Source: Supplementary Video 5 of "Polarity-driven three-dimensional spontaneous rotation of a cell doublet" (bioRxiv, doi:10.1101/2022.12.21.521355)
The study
The authors embed single MDCK II cells (dog kidney epithelial line) in a thin layer of Matrigel near the coverslip, obtain pairs of adhering cells (doublets), and use live 3D imaging, perturbations and theory to study how the two cells move, how they are shaped, and where cytoskeleton and adhesion proteins lie.

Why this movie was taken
It is part of the live description of protein distribution in doublets; no drug perturbation is mentioned. Cells express E-cadherin-mNG (green, a marker of cell-cell contacts); F-actin is labelled with the live dye SiR-actin (grey). Columns, left to right: merge, E-cadherin, F-actin. There are two rows, apparently two doublets or two recordings (not stated); the lower row is black in the last frame, presumably because that recording is shorter. Whether images are projections or single sections is not stated. The printed clock (hh:mm) runs from 00:00 to 01:08 over 35 frames, so about 2 min apart if evenly spaced. Scale bar 5 µm.

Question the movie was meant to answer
Where is F-actin in the doublet relative to E-cadherin, and do the two patterns change over time, and if so how?

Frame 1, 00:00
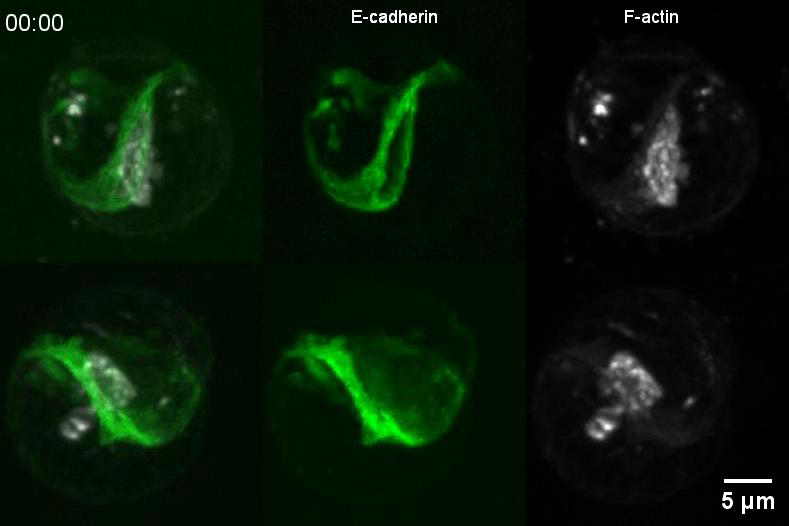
Each doublet is two MDCK II epithelial cells bound to each other and surrounded by Matrigel. E-cadherin molecules on facing membranes bind one another and couple through catenins to cortical actin, while myosin acting on that actin sets tension and cell shape. In related epithelial cysts, matrix contact and cell-cell contact together orient polarity, and an actin-rich apical surface forms between the cells and opens into a lumen. The recording asks whether actin simply follows the adhesive contact or forms its own domain, and whether that relationship shifts.

Both doublets are already adherent. E-cadherin concentrates along a bent interface, S-like in the upper pair and roughly its mirror image in the lower, so the two cells partly wrap around each other. A fainter E-cadherin sheet spreads from the interface toward one side in each pair; it is continuous with the bright line, so it is probably the curved contact seen obliquely through the depth of the doublet, rather than E-cadherin on one cell's free surface. F-actin faintly outlines the outer cortex but is densest in a granular patch at the contact. In the upper doublet this patch largely fills an E-cadherin-poor gap about 7 µm long bordered by E-cadherin strands; in the lower it lies beside the band, with a smaller, hollow-looking actin body across it. The patch is probably a nascent apical domain with microvilli, though a tilted or projected contact could exaggerate the separation. One frame cannot show motion.

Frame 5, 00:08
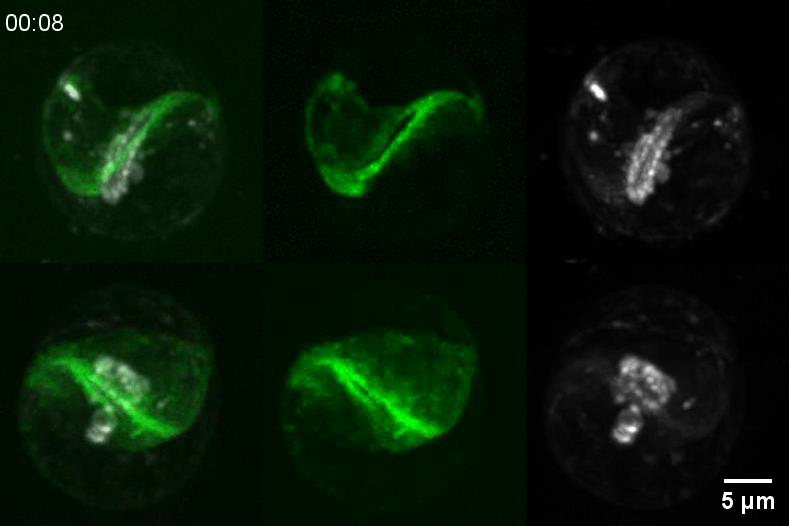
Both doublets are turning as units within the Matrigel, carrying their contact and actin patch with them. In the upper pair the patch swings clockwise by roughly 20° in 8 min, while actin spots in the two cells shift in opposite directions around the centre and the outer outline stays almost in place. The lower pair turns more slowly and the other way. In related work, such turning comes from actomyosin and protrusive forces acting on the matrix; the force-generating structures are not resolved here.

The upper E-cadherin loop collapses to a line by 00:04 and then reopens as a narrow slit, while the actin patch narrows into parallel rows. This fits a contact tilting through an edge-on view, rather than adhesion being lost and rebuilt. The rows may be the two cells' apposed apical cortices. E-cadherin in the lower pair likewise resolves into paired lines. The earlier gap and side-by-side placement therefore depend partly on viewing angle, but actin remains a compact domain distinct from the wider adhesive contact.

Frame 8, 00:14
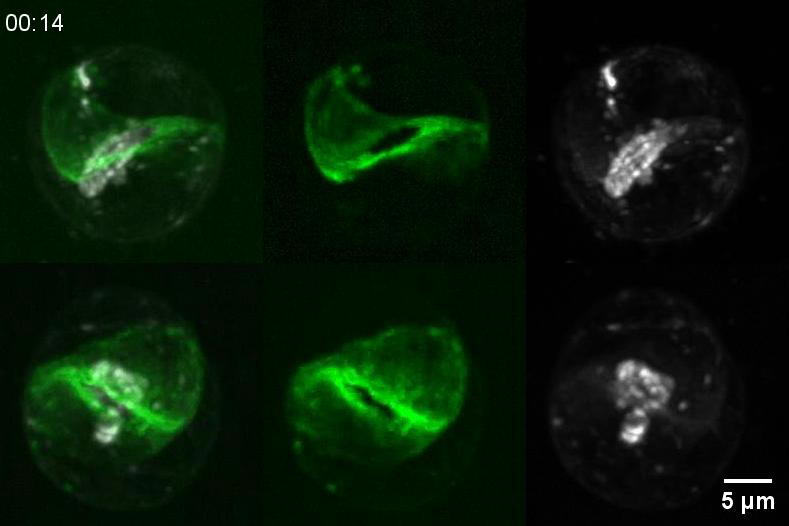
The two doublets keep rotating as units, and the upper one keeps its clockwise pace or speeds up slightly: its contact and actin patch turn together by about 20° in 6 min. Bright cortical actin spots on opposite sides of this pair travel the same way round, though one on the upper cell covers only about 15°, while the outer outline nearly holds its place; the cells are moving around each other within a fixed pocket of Matrigel. The lower pair turns the other way by only about 10°.

The E-cadherin-poor slit opens into a lens bordered by E-cadherin in both contacts, but on different schedules. In the upper pair it opens almost entirely by 00:10 and then stays near 5 µm long and 1.3 µm wide; in the lower it lengthens to about 5 µm and is still widening, at just under 1 µm. The upper actin patch overlaps the gap but overshoots one end; in the lower pair the gap falls between the two actin bodies. This fits a junctional ring around a cleared, probably apical, zone, with actin lying partly to either side. The contact's continued tilting could open the slit by itself, and the actin patches do not clearly grow, so lumen expansion is not established.

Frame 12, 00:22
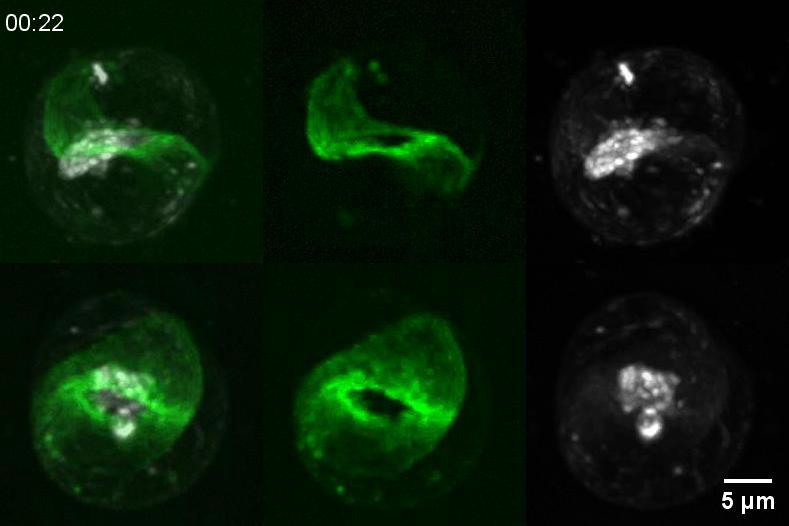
The two doublets keep rotating in opposite senses, and each carries its E-cadherin contact and actin patch as one unit. The upper contact and patch swing clockwise by about 20° in 8 min, a little slower than before, and the lower contact turns about 12° counterclockwise, near its earlier pace. The far end of the upper contact now curls into a hook opposite to the first, so the interface is more clearly S-shaped. Its cells may be bending the contact as each pushes past the other, though turning could also bring the hook into view. At this end the upper cell's forward margin bulges past the contact as a thin, faintly actin-labelled sheet, leaving a notch in the outline; it is probably a protrusion spreading over the partner and the matrix.

The two E-cadherin gaps now diverge: the upper one shortens from about 5 to 3.5 µm, whereas the lower stays about 5 µm long and widens from 1 to 2 µm into an oval. As it opens, the lower actin bodies draw closer together across it. Widening at fixed length is what a junctional ring tilting toward face-on would show, though real opening could contribute. The smaller body keeps its hollow centre, probably an actin-coated vesicle or pocket. Actin remains concentrated at the contact without spreading along the whole E-cadherin band.

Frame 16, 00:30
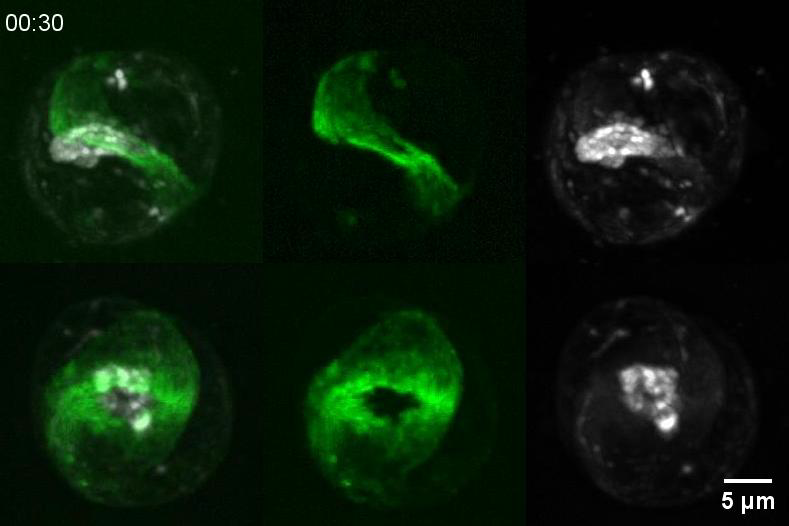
The two doublets keep rotating in opposite senses at much the same pace: the upper contact and its actin patch swing about 20–25° clockwise, and the lower gap and actin about 15–20° the other way. Cortical actin spots in the two upper cells move the same way but lag slightly, the brightest by about 5°, so the cells are still circling as a coupled pair while some cortical actin slips behind, perhaps because it is held by the matrix.

In the lower doublet, E-cadherin now forms a broad collar around a rounder gap, still about 5 µm long but now about 3 µm wide. The smaller actin body swings round against the main patch, making an incomplete actin ring with a dimmer centre over that gap. This fits a contact turning face-on, with a probably apical actin domain inside the adhesive zone; the earlier side-by-side arrangement was partly a matter of viewing angle. The upper gap narrows to a thin slit while its actin patch keeps roughly its size, as expected if that contact tilts edge-on. The gap therefore shows no steady lumen growth, and actin stays central while E-cadherin extends further out.

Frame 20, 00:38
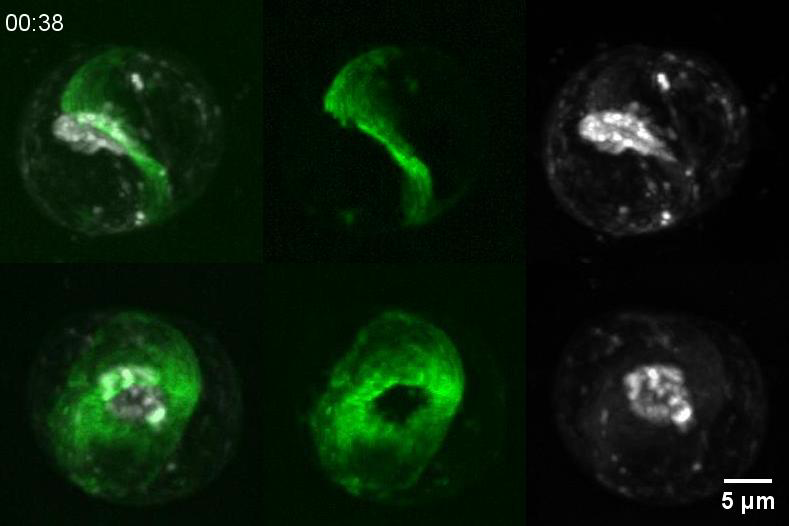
The lower doublet keeps turning its contact toward a face-on view, showing the adhesive interface as a broad E-cadherin disc with a cleared oval about 5 by 4 µm. Its actin bodies close into a nearly complete beaded ring, bright where it meets the E-cadherin edge and dimmer across the hole. This supports a probably apical actin domain framed by the adhesion zone. The hole has widened slightly without lengthening, as tilt would make it do, so it does not prove lumen growth.

The upper contact now lies nearly edge-on: its slit closes to one line by about 00:32 while its actin patch persists, tapering along one side. Its ends bend in opposite directions, more clearly S-shaped, as if the circling cells wrap around each other. The rotations continue at about 15–20° clockwise in the upper pair and 10–15° counterclockwise in the lower.

In the upper doublet, the cell away from the actin mass gains a faint, straight actin fibre about 10 µm long, visible from 00:32–00:34. It runs from near the bright cortical actin rod to a small actin spot near the contact's end, like a stress fibre with dense ends; it may have assembled or turned into view.

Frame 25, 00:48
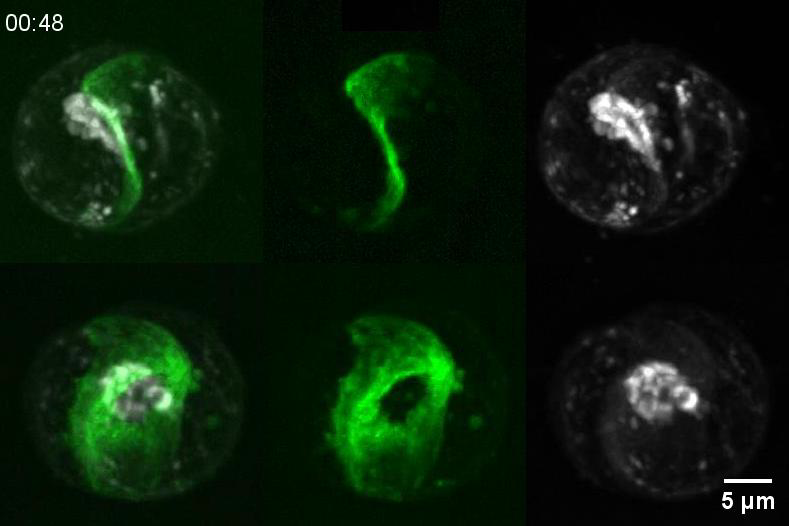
Both doublets keep circling as coupled pairs. The upper contact swings about 25–30° clockwise in 10 min and now stands steeply between its two cells, still S-shaped. Bright cortical actin spots on opposite sides of this pair follow the same way round but lag a little, the brightest covering about 20°. Those near the lower end of the contact grow from a few into a cluster, whose signal rises by about 60% while actin elsewhere brightens by only about 10%, so actin is probably accumulating there. By the direction of turning, this cluster lies at the trailing end of its cell, so it could be contracting cortex or matrix anchorage, though neither is identified here. The upper actin patch resolves into a line along the E-cadherin plus a lobed mass lying mostly on one cell's side. The straight actin fibre persists in the other cell.

The lower E-cadherin gap turns about 25–30° counterclockwise at nearly constant size, carrying the small hollow actin body along its rim. The surrounding disc narrows and its upper edge draws into a hook, probably because a curved contact is tilting past face-on. Actin remains within and around the gap in this turning contact, which favours a stable central domain over lumen expansion.

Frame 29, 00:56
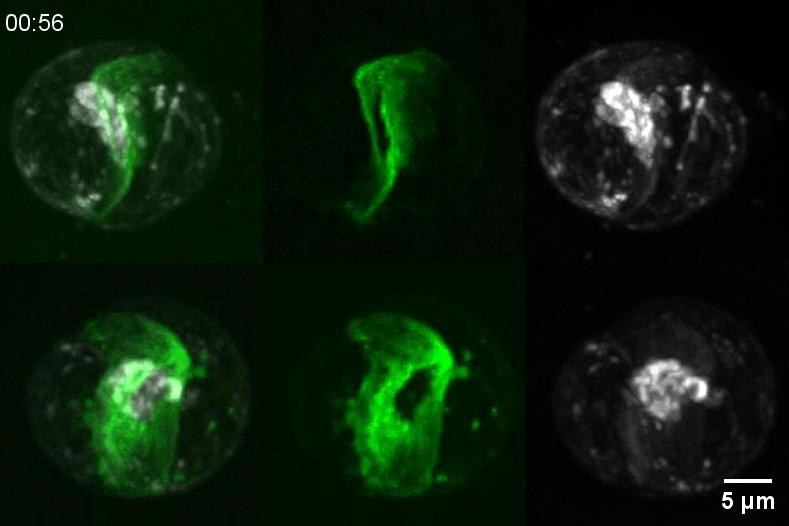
Both doublets keep circling, and their contacts now tilt in opposite ways: the upper opens toward the viewer while the lower moves further past face-on. The upper E-cadherin line begins to split at 00:50 and widens steadily into a slit about 7 µm long. Actin lies along this slit in beaded rows and still overshoots toward one cell. The reappearing gap, about as long as at the start, supports a lasting, probably apical, cleared zone that is lost from view edge-on, though slight real opening cannot be excluded. In-plane turning here slows to roughly 10°.

In the upper doublet, the cell away from the actin mass keeps its thin, straight actin bundle, which becomes brighter and sharper and now spans about 7 µm between a far spot and a second bright actin rod that appears beside the first around 00:50. It is probably a contractile cable near the matrix-facing surface; myosin and adhesions are not labelled.

The lower gap turns about 10–15° counterclockwise and narrows with its E-cadherin disc, while actin stays clustered over it. Small E-cadherin puncta become more evident beside this contact, perhaps endocytic vesicles or surface clusters. Near the contact's hooked end, a cortical actin spot begins to brighten.

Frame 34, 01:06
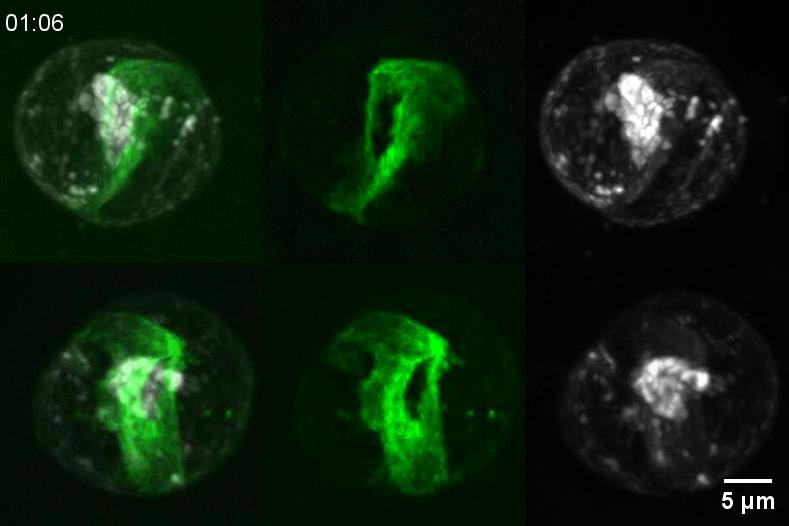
Both doublets keep circling in opposite senses, and their contacts continue to tilt in opposite ways. The upper contact opens further toward the viewer: its E-cadherin spreads from a narrow sheet into a wider one around a gap now about 2 µm across but no longer than before. Its actin patch swings about 15–20° clockwise and widens into a cobbled mass overlying more of the gap. This fits one densely actin-coated, probably apical domain now seen less edge-on, though growth could add to it; actin brightens across the whole doublet, so the wider patch alone is weak evidence.

The lower gap turns about 15° counterclockwise and narrows to a slit as its disc slims, keeping its 5 µm length, while the actin stays clustered there. The gap widening in one pair while narrowing in the other argues for rotation over steady lumen growth.

In the upper doublet, the straight actin bundle shortens from about 7 to 2 µm in 10 min, its far spot and bright rod drawing together while the rod brightens. This looks like a contracting cable, although turning end-on would also shorten it. In the lower pair, two cortical actin spots near opposite ends of the contact brighten by roughly 40–50% while the central patch stays level, possibly contractile cortex or matrix anchorage. Two E-cadherin puncta persist in one lower cell, away from the contact, so they are probably vesicles or surface clusters.

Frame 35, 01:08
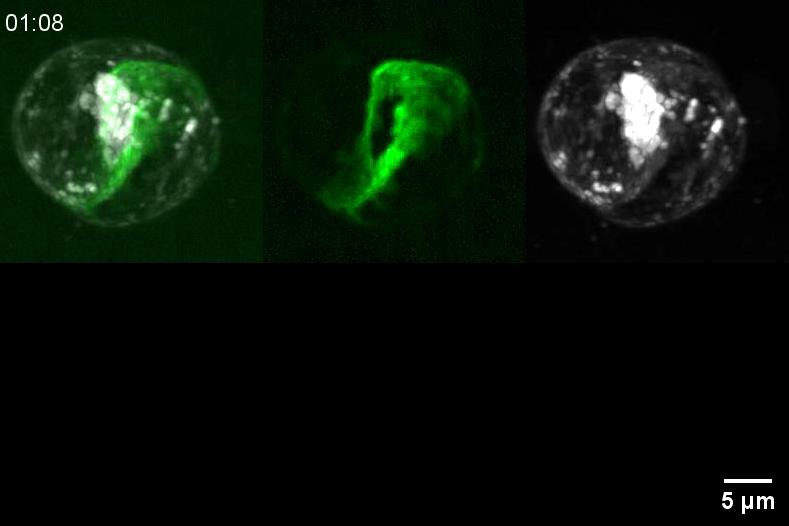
The upper doublet keeps circling, with only a small further step expected over 2 min. The lower end of its contact and the cortical actin spots in both cells shift slightly clockwise, by about 5°. The E-cadherin-poor gap stays about 7 µm long and 2 µm wide, with no measurable opening. The actin mass still covers much of the gap and overshoots toward one cell. It looks brighter, but so do actin elsewhere in the doublet and E-cadherin, all in this one step, so this is probably a display or signal change rather than new assembly. The lower recording has ended, so it says nothing about that doublet's fate.

Over the hour, F-actin remains a compact domain within or beside the E-cadherin gap, while E-cadherin occupies the wider surrounding contact. Most apparent rearrangement is probably this pattern turning with the cells. The domain is probably apical: in another recording from this study, the apical marker podocalyxin sits between the cells in the E-cadherin-poor part of the contact. No apical marker is present here, and slow lumen growth remains untested.

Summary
MDCK doublets combine adhesion, polarity and motility. E-cadherin holds the cells together, cortical actin bears tension, and actomyosin probably drives movement against the Matrigel. At 00:00 both pairs already had a bent E-cadherin contact with a dense F-actin patch at it. Both then circled as coupled units: the upper contact turned nearly half a turn clockwise by 01:08, and the lower roughly 100–120° counterclockwise by 01:06. As the contacts tilted, the same structure appeared in different views. The lower contact opened from a band to a disc with a central hole (00:38), then slimmed by 01:06; from 00:14 its hole stayed about 5 µm long while its width rose from about 1 to nearly 4 µm and fell again. The upper slit was visible at 00:14, closed to a line by 00:38 and was open again, about 7 µm long as at the start, at 00:56. Steady hole length and opposite changes in the two pairs fit rotation better than steady lumen growth. The actin patch persisted throughout, at or beside the hole. It is probably a nascent apical domain; another recording from the study shows podocalyxin in such gaps, but no apical marker is present here.

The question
The movie answers partly. Where actin lies is fairly clear: the densest F-actin forms a compact central domain in and around an E-cadherin-poor gap, while E-cadherin fills the wider contact around it. The lower pair at 00:38 shows this best, with the upper pair at 00:14 and 00:56 in support. Weaker actin lines the outer cortex, with bright spots, a straight fibre in one upper cell, and a probable thin protrusion past the upper contact's end (00:22). Over time, the contact pattern turns with the cells and persists (00:00 to 01:08 above, to 01:06 below). What does change is peripheral: actin spots grow near contact ends (00:48 above, 01:06 below). Slow remodelling of the contact is not resolved: tilt changes the apparent gap, overlap depends on viewing angle, and actin signal climbs across both doublets, not only at the contact, as gradual SiR-actin uptake would make it do.

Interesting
The contact's bend matches the direction of turning: S-shaped in the clockwise pair, mirror-image in the counterclockwise pair (00:00, 00:56). Each cell's forward end thus appears to wrap around its partner's rear, perhaps through its polarised force. The shapes are fairly clear, but two doublets cannot establish a link. Test: 3D contact shape against rotation in many doublets, before and after acute myosin inhibition.

Cortical actin advances more slowly than the contact: the brightest upper spot turned about 120° by 01:06, against about 155–175° for the contact. A straight actin fibre in the same cell, seen from about 00:32, shortened from about 7 to 2 µm between 00:56 and 01:06 as its ends converged. These could be contractile, matrix-anchored structures that help drive turning. The lag and shortening are measured but in projected positions, so the cause is a guess. Test: image myosin and paxillin, then laser-ablate or optogenetically activate spots.

A small, hollow actin body beside the lower patch joins the gap's rim (00:00, 00:56). It could be an actin-coated apical vesicle or a side pocket of the lumen. Its persistence is likely; its identity is a guess. Test: podocalyxin and Rab11 markers with a fluid-phase dye.

